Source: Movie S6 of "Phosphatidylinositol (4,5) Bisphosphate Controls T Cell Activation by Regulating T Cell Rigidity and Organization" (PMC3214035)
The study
The authors ask what the membrane lipid PIP2 does when primary mouse T cells are activated by antigen presenting cells (APCs). They change PIP2 production, mainly by overexpressing isoforms of the PIP2-generating enzyme PIP5K, and follow where PIP2 and signalling proteins go.

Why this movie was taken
It tests how extra PIP5K β affects the distribution of accessible PIP2. A 5C.C7 TCR transgenic T cell, retrovirally transduced with the PIP2-binding sensor PLCδ PH-GFP and with non-fluorescent PIP5K β, meets a CH27 B cell lymphoma APC loaded with 10 µM MCC agonist peptide, at 37°C. The paper describes the layout as DIC on top and, below, a top-down maximum projection of GFP fluorescence (21 planes, 1 µm apart) in rainbow false colour, blue low to red high. The two sample frames seen here show only grey DIC-like images, so it is unsure whether the fluorescence panel is in this file. Frames are 20 s apart; 44 frames, about 14 min. No clock or scale bar is visible.

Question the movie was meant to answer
Where in the T cell, if anywhere, does the PIP2 sensor accumulate before, during and after contact with the APC, and for how long?

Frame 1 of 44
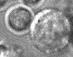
A T cell is about to be tested for how it places PIP2 when it meets an antigen-presenting B cell. The smaller round cell is probably the 5C.C7 T cell, and its larger, granular neighbour the CH27 lymphoma cell, which displays MCC peptide on MHC class II. In such couples, TCR engagement is known to drive actin-based spreading into a broad synapse within a minute or two. PIP2 in the inner leaflet supports this by anchoring cortical actin and regulating its assembly, and it is also the substrate that PLCγ cleaves to IP3 and diacylglycerol, and that PI3K converts to PIP3. Accessible PIP2 at the interface therefore reflects synthesis against consumption and masking by bound proteins. Extra PIP5K β should push synthesis up, and PLCδ PH-GFP reports the result, although its PH domain also binds IP3.

At this moment the two cells lie side by side, touching or nearly so, but the T cell has not visibly committed: it remains almost spherical, with no flattened interface, lamella or trailing uropod. It is probably at or just before first contact. Only transmitted-light contrast is shown, so this frame reveals shape and contact but not where PIP2 lies.

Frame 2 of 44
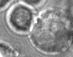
The T cell has begun to form a tight couple with the B cell. Within one 20 s interval, its side facing the APC has gone from convex to nearly straight, and the two membranes now meet along a broad front with a sharp corner at its lower end. Elsewhere the T cell stays rounded, with no clear uropod, so the change is concentrated at the contact. The B cell's edge also looks jagged near the upper part of the interface, perhaps from ruffling or being pushed by the T cell. Some of the sharpening could come from a focus change, since internal detail in the B cell changed too.

In other T cell couples, LFA-1 adhesion and TCR signalling drive this flattening: the cortex is softened as ERM proteins let go of the membrane, while Rac and Arp2/3 build new actin. PIP2 pulls these steps in opposite directions. It recruits actin-building proteins such as WASP, but it also holds ERM proteins in place, and in killer T cells its cleavage by PLCγ1 is what strips ezrin from the membrane [PMC6470250]. Extra PIP5K β could therefore either feed or resist this spreading; transmitted light cannot show whether the sensor has accumulated here.

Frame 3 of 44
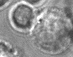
The T cell is pressing further into the couple. Its rear edge has moved toward the B cell while neighbouring cells barely moved, so this is not stage drift. The B cell's near edge has also shifted back, with the small dark notch beside the contact moving along with it, so the T cell is probably pushing or the pair is settling together.

The T cell's contact side is no longer the straight, sharp line of the last frame. A paler, less granular zone now lies between its dense body and the B cell, probably a thin actin-rich lamella that excludes organelles, though B cell ruffles or a tilted contact could look similar. The B cell's blurred outline shows that focus changed too.

In other T cells, Rac- and Arp2/3-driven actin builds such protrusions while PLCγ consumes PIP2 at the same membrane. Extra PIP5K β could help replace it, but the sensor is not visible here. No uropod has formed.

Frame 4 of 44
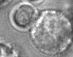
The T cell keeps pushing toward the B cell about a minute into the movie, but its grip is uneven. Its dense body has shifted further by roughly 7% of its diameter, and the B cell's facing edge has given way by somewhat more, so the APC is now flattened along a nearly straight front. A pale, organelle-poor zone continuous with the T cell bridges the cells along the upper half of that front, which favours T cell cytoplasm over B cell ruffles. At the lower end, however, the T cell's flank has rounded off the sharp corner seen before, and only faint material spans the space there, so the contact is not yet spread over the whole width. The dark notch in the B cell's edge has faded, but the whole outline refocused, so this does not show that a gap closed.

In normal couples of these same cell types, a wide actin-based lamellum reaches several micrometres into the T cell during the first three minutes, and the PLCδ PH sensor is among the proteins that gather in it [PMC4523204]. The pale zone is probably that region, but no sensor signal is visible. In those couples the uropod is also largely confined to the first minute; here the rear has been round throughout.

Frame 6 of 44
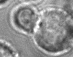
The T cell spreads over the B cell until it holds it across nearly its whole width. Over these 40 s its rounded profile becomes a dome with its broad base on the APC. The lower margin now runs almost straight into the contact corner, and the interface lengthens to nearly the cell's full width. Most of this happens in the first 20 s, then slows. Refocusing brightened the B cell's outline but would not by itself reshape the T cell this way.

A rounded body, probably the nucleus, lies back from the interface, leaving a cytoplasmic zone in between. In normal couples of these cell types, the nucleus sits about twice as far from the interface in the first two minutes as later, while the lamellum occupies the space [PMC4523204]. Centrosome movement into this zone often follows in other T cells, but no centrosome is resolved here. A dark spot just on the B cell side is present in both steps; it could be a vesicle or a membrane pocket.

Wider contact should engage more TCR and increase both PIP2 use and, with PIP5K β, resupply. The sensor remains unseen.

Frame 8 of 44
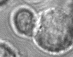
The T cell has stopped advancing and is remodelling along its contact, flattening against the B cell while its attachment shifts sideways. Its body lengthens parallel to the interface, and the probable nucleus changes from nearly round to oval, mostly in the first 20 s. Both contact corners and the dark spot beside the interface then move the same way, while the neighbours and the B cell's far edge hardly move. This suggests that the T cell and the adjoining B cell surface slide or rotate together, so the interface shifts rather than clearly widening further. Shared movement favours a firm adhesion, probably through LFA-1 and TCR coupled to actin, although focus changes alter the B cell's outline.

A small dark body appears in the cytoplasm between nucleus and synapse; it could be a vesicle or a focus effect, and does not establish centrosome movement. In other couples, sustained PIP2 turnover supports this actin remodelling, but the sensor's location remains unseen. There is still no uropod.

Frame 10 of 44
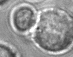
The T cell seems to be easing out of its fullest spreading about three minutes in, while keeping its hold on the B cell. In the first 20 s its lower flank pulls back from the sharp contact corner and rounds up. Pale, thin material still bridges that corner afterwards, either a lamella left behind or the cell's edge out of focus. The dense body now sits nearer the other end of the interface. The B cell surface meanwhile bulges toward the T cell, carrying the dark spot with it, so the contact becomes a curved line. Contrast along it sharpens in the second step, partly through refocusing.

In other T cell couples, actin-driven spreading gives way to partial contraction at about this time, as Arp2/3 activity falls and myosin II pulls inward. PIP2 consumption and resupply could influence that timing, but no sensor is visible.

A cytoplasmic wedge still separates nucleus from synapse. The small dark body noted there at frame 8 did not persist, so it is not evidence for an organelle docking there.

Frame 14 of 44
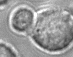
The T cell is rounding up while staying attached to the B cell, so the relaxation seen at frame 10 has continued to just over four minutes. Its body goes from oval to nearly circular, mostly over the first 40 to 60 s, and the cytoplasmic wedge between nucleus and synapse is lost. The B cell's surface fills in against the upper part of the contact, so the couple is not separating.

In the last 20 s, a smooth grey zone becomes clear between the T cell's dense body and the lower contact corner, where thin material lingered before. It is probably organelle-poor T cell cytoplasm, either a retained foot or a new lamella, though a B cell protrusion or a focal shift could look similar.

In other T cells, myosin contraction and reduced actin assembly favour such rounding, while integrins can hold the contact. PIP2 could support both cortical tension and adhesion through ERM proteins and talin, but its sensor remains unseen.

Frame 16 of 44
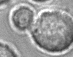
The couple is loosening at one end of its contact while holding at the other, about five minutes in. A bright gap opens at the upper margin by the first 20 s and then deepens into a cleft, as the B cell's upper shoulder rounds away from the T cell. The join is now concentrated toward the lower corner, where grey cytoplasm still connects the cells. Refocusing sharpened the B cell's outline in the second step and may exaggerate the cleft, but the gap appeared earlier. Frame 14's reading that the B cell was filling in against this margin therefore did not last.

The dense T cell body briefly extends into the lower foot, then rounds again, so the foot is probably T cell cytoplasm. A rounded, paler nucleus is clearer, with cytoplasm again on its contact side.

In other T cells, falling actin assembly and cortical tension shrink the synapse edge while integrins hold part of it. PIP2 could support that remaining adhesion through talin, but no sensor is visible.

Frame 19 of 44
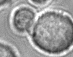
The couple is still held together six minutes in, but the B cell has lost its flattened face and the T cell now grips it through a soft, organelle-poor foot. In the first 20 s the T cell broadens toward the lower contact corner, then its dense body rounds back, leaving pale cytoplasm drawn out to the B cell. By the last step the B cell shows a smooth convex edge facing the T cell, and the foot spans the space as a wedge with a thin lower margin. Better focus helps reveal that edge, but the upper cleft has stayed open throughout, so partial loosening is real.

The dark spot moves steadily to the B cell's margin, where the foot ends, so a membrane pocket or adhesion-linked structure is now likelier than a deep vesicle.

In other T cells, integrins and a little actin assembly can keep such a foot attached while cortical tension rounds the body. PIP2 could sustain both through talin and ERM proteins, but the sensor remains unseen. A neighbouring cell also approaches the upper cleft, without clear contact.

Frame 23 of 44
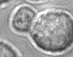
The couple is tightening again just after seven minutes, so the loosening noted at frames 16 and 19 was not the start of detachment. In the first 20 s, dense T cell material, including a transient dark body, fills the pale foot. The T cell then lengthens along the interface and, over the next 20 to 40 s, forms a nearly straight side facing the B cell. The upper cleft narrows, and a granular zone replaces the B cell's smooth convex edge. That zone could be B cell surface bulging forward or a T cell lamella lying over it; a focus change affects its appearance.

The retained foot probably served as an anchor for renewed spreading. In other T cells, continuing TCR and integrin signals can restart Arp2/3-driven actin growth, and PIP5K β could help by resupplying PIP2, but the sensor remains unseen.

The dark spot stays by the lower corner, now slightly inside the B cell's outline, so its depth is uncertain. The neighbour retreats from the upper cleft, so it probably did not drive this change.

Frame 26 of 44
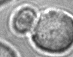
The T cell holds its new grip past eight minutes, so the tightening seen at frame 23 lasts. Its dense body stays drawn out along the interface, about 1.3 times as long as it is deep, and both its contact side and its rear have edged slightly toward the B cell rather than away. Its lower end extends a little further toward the lower corner. In the last step the granular zone between the cells gives way to a narrow pale band against a nearly straight B cell face. That step coincides with a strong focus change that thickens every outline, so the band need not be an open gap or a retreat. It does suggest that the granular zone was overlapping membrane, either a T cell lamella or B cell ruffles, rather than the B cell body.

In other T cells, myosin pulling on freshly nucleated actin keeps tension in the plane of the synapse and helps sustain it [PMC7049817]; integrins hold as well. PIP2 turnover could tune either, but the sensor remains unseen. The dark spot merges with the B cell's rim, favouring a surface-associated structure.

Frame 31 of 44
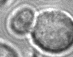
The couple stays joined to about ten minutes, with the B cell rounding up at one end and the T cell shifting to make room. The B cell's upper shoulder fills out toward the T cell, and the pale band between them narrows to a single edge. The interface swings about the lower corner, which barely moves. The T cell slides slightly along the contact toward that corner and its rear shifts outward, while the neighbour below stays nearly still. It keeps its depth, length and area, so it is displaced rather than compressed. At frame 30 the interface bows slightly toward the T cell; in the last 20 s its middle bows back into the B cell, so the T cell is not simply yielding. The lower corner probably remains the firmer attachment.

Dense cytoplasm lies between the T cell's paler, probably nuclear region and the lower contact. It could hold organelles facing the synapse, but no centrosome is resolved. A bright boundary along the upper contact could be a slight gap or only edge contrast.

In other T cells, integrin–talin links keep adhesion after spreading ends, and PIP2 supports them. Extra PIP5K β might also stiffen the cortex through ERM proteins, but neither effect nor the sensor is visible.

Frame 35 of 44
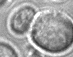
The T cell stays attached past eleven minutes and lengthens further along the B cell, to about one and a half times its depth. Over the first 40 s the interface loses its bow and tilts about the still nearly fixed lower corner. The T cell's upper end extends along the B cell's shoulder while its rear barely moves, giving an oval with a long, flattened contact side.

A bright boundary now reaches almost to the lower corner and is as bright as the B cell's free edge. It could be edge contrast or a thin gap, so this longer apposition does not prove tighter adhesion.

Dense cytoplasm persists between the nuclear region and the lower contact, making a lasting organelle-rich zone likelier, though no centrosome is resolved. In other T cells, continuing TCR signals can sustain actin growth and integrin grip this late. PIP5K β might help by resupplying PIP2, but the sensor remains unseen. The B cell's ragged upper margin could be ruffling or a focus change.

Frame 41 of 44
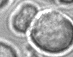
The T cell stays attached past thirteen minutes and slides along the B cell while narrowing, rather than spreading further. Its length hardly changes, but its depth falls by about a tenth, and its body shifts toward the upper end of the contact by roughly 8% of its length. The B-side contact corner stays put while the T cell's own lower tip moves a little way up from it. The interface is almost straight for the first 40 s. The B cell's shoulder then rounds out and the T cell's contact side becomes concave around it. From about the third step the T cell's rear flattens, ending with a shallow dent only about a twentieth of its depth, and two pale lobes show inside. These could be one indented nucleus. This is neither a uropod nor, on this evidence, division.

The narrowing probably reflects cortical contraction while the upper end pushes along the B cell; passive bending around the rounding APC is also possible. In other T cells, myosin II contracts the cortex while integrins hold the contact. PIP2-dependent ERM and talin links could couple these forces, but the sensor remains unseen.

A dense region persists near the lower contact, keeping a synapse-facing organelle zone plausible. The B cell's upper margin smooths, so its raggedness at frame 35 was temporary ruffling or partly focus.

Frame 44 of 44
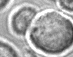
The T cell slides back along the B cell and its rear rounds out again while it still cups the APC, so the couple is joined as the movie ends just past fourteen minutes. The shallow rear dent is gone within 20 s and the rear is convex by the next frame, while the contact side stays concave. The upper end draws back and the lower end returns toward the contact corner. Such quick reversal argues against lasting constriction or division. A transient cortical contraction, probably by myosin II, would fit; so would passive release as the cell slides back. Another cell also comes up against the B cell's far shoulder and could be pressing on it.

The dense region near the lower contact becomes diffuse, weakening the case for a lasting synapse-facing organelle zone. The dark body now lies clearly inside the B cell's outline; if it is the earlier spot, a vesicle or deep pocket is likelier than the surface structure favoured at frame 26, although focus shifts too.

The T cell thus keeps a long-lived but shape-changing contact. Whether PIP5K β helped is open: PIP2 supports talin and actin, yet CD4 T cells lacking one PIP5K γ isoform adhere more strongly, not less [PMC4865508]. With no comparison cell or visible sensor, PIP2's location and duration remain unanswered here.

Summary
A T cell reading peptide–MHC normally spreads over its APC by actin growth and holds on through LFA-1. PIP2 supports both, while PLCγ and PI3K consume it; extra PIP5K β should raise its supply. Here the probable T cell touches, or nearly touches, the B cell while still round (0 s), flattens against it by 20 s, and becomes a broad-based dome by 1 min 40 s. From about 3 min it rounds up, and by 5 min a cleft opens at the upper contact while a foot of probable T cell cytoplasm holds the lower corner. From about 6 min it re-spreads and, with a pause between about 8 and 10 min, keeps lengthening along the interface: its length is 1.1 times its depth at 6 min, 1.3 at 8 min 20 s, 1.5 at 11 min 20 s and 1.6 at 13 min 20 s. Around 13 min it slides along the B cell, narrows and flattens at the rear, then slides back and rounds out. It still cups the B cell at 14 min 20 s. Renewed actin growth and myosin contraction over lasting adhesion could explain this, but neither was imaged.

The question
This movie, as shown, does not answer the question. All frames are transmitted-light images with no sensor signal, so whether accessible PIP2 accumulates in the T cell, where, and for how long cannot be judged. The frames provide only a timetable for reading the missing fluorescence: no committed contact in frame 1, flattening in frame 2, broad spreading by frame 6, partial loosening in frames 16–19, and continued attachment through frame 44. In couples of the same cell types without extra PIP5K, the same sensor gathers in a deep lamellum mostly during the first three minutes [PMC4523204], so frames 2 to about 11 are where a change should show first. There is no "after contact" period, because the couple never separates. Nor can the persistence be credited to PIP5K β without control cells; CD4 T cells lacking PIP5K γ90 adhere more, not less [PMC4865508]. Even with fluorescence, membrane folding at the interface and PH-domain binding to IP3 would need checking.

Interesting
1. The T cell spreads, loosens and re-spreads without detaching (frames 6, 16 and 23), then ends up stretched along the interface (frames 23–41). Normal 5C.C7 cells on CH27 cells are instead about 1.2 times as deep as they are wide 2–5 min after coupling [PMC4523204]; here depth is only about 0.6 of width by 13 min. I am fairly sure of the shape, less of the cause, since one cell is shown, the times differ and focus shifts. Image F-actin, myosin and calcium together, with and without PIP5K β and with an Arp2/3 or myosin inhibitor.

2. The lower contact corner holds while the upper end opens (frames 16–19), and it barely moves in frames 26–41 even as the T cell slides slightly past it and back. It may be a local integrin-rich anchor. Confidence is moderate. Image LFA-1 and talin in 3D, then add LFA-1-blocking antibody after coupling.

3. A dark spot lies in the B cell near the interface, already present in frame 1, so the couple probably did not create it. Over the first six to seven minutes it travels along the contact to the lower corner, about three quarters of a T cell diameter, so the B cell's surface or interior may be turning against the T cell. A dark body inside the B cell at the end may be the same structure, but its identity across frames is uncertain. Label B cell membrane and lysosomes, and compare APCs without peptide.

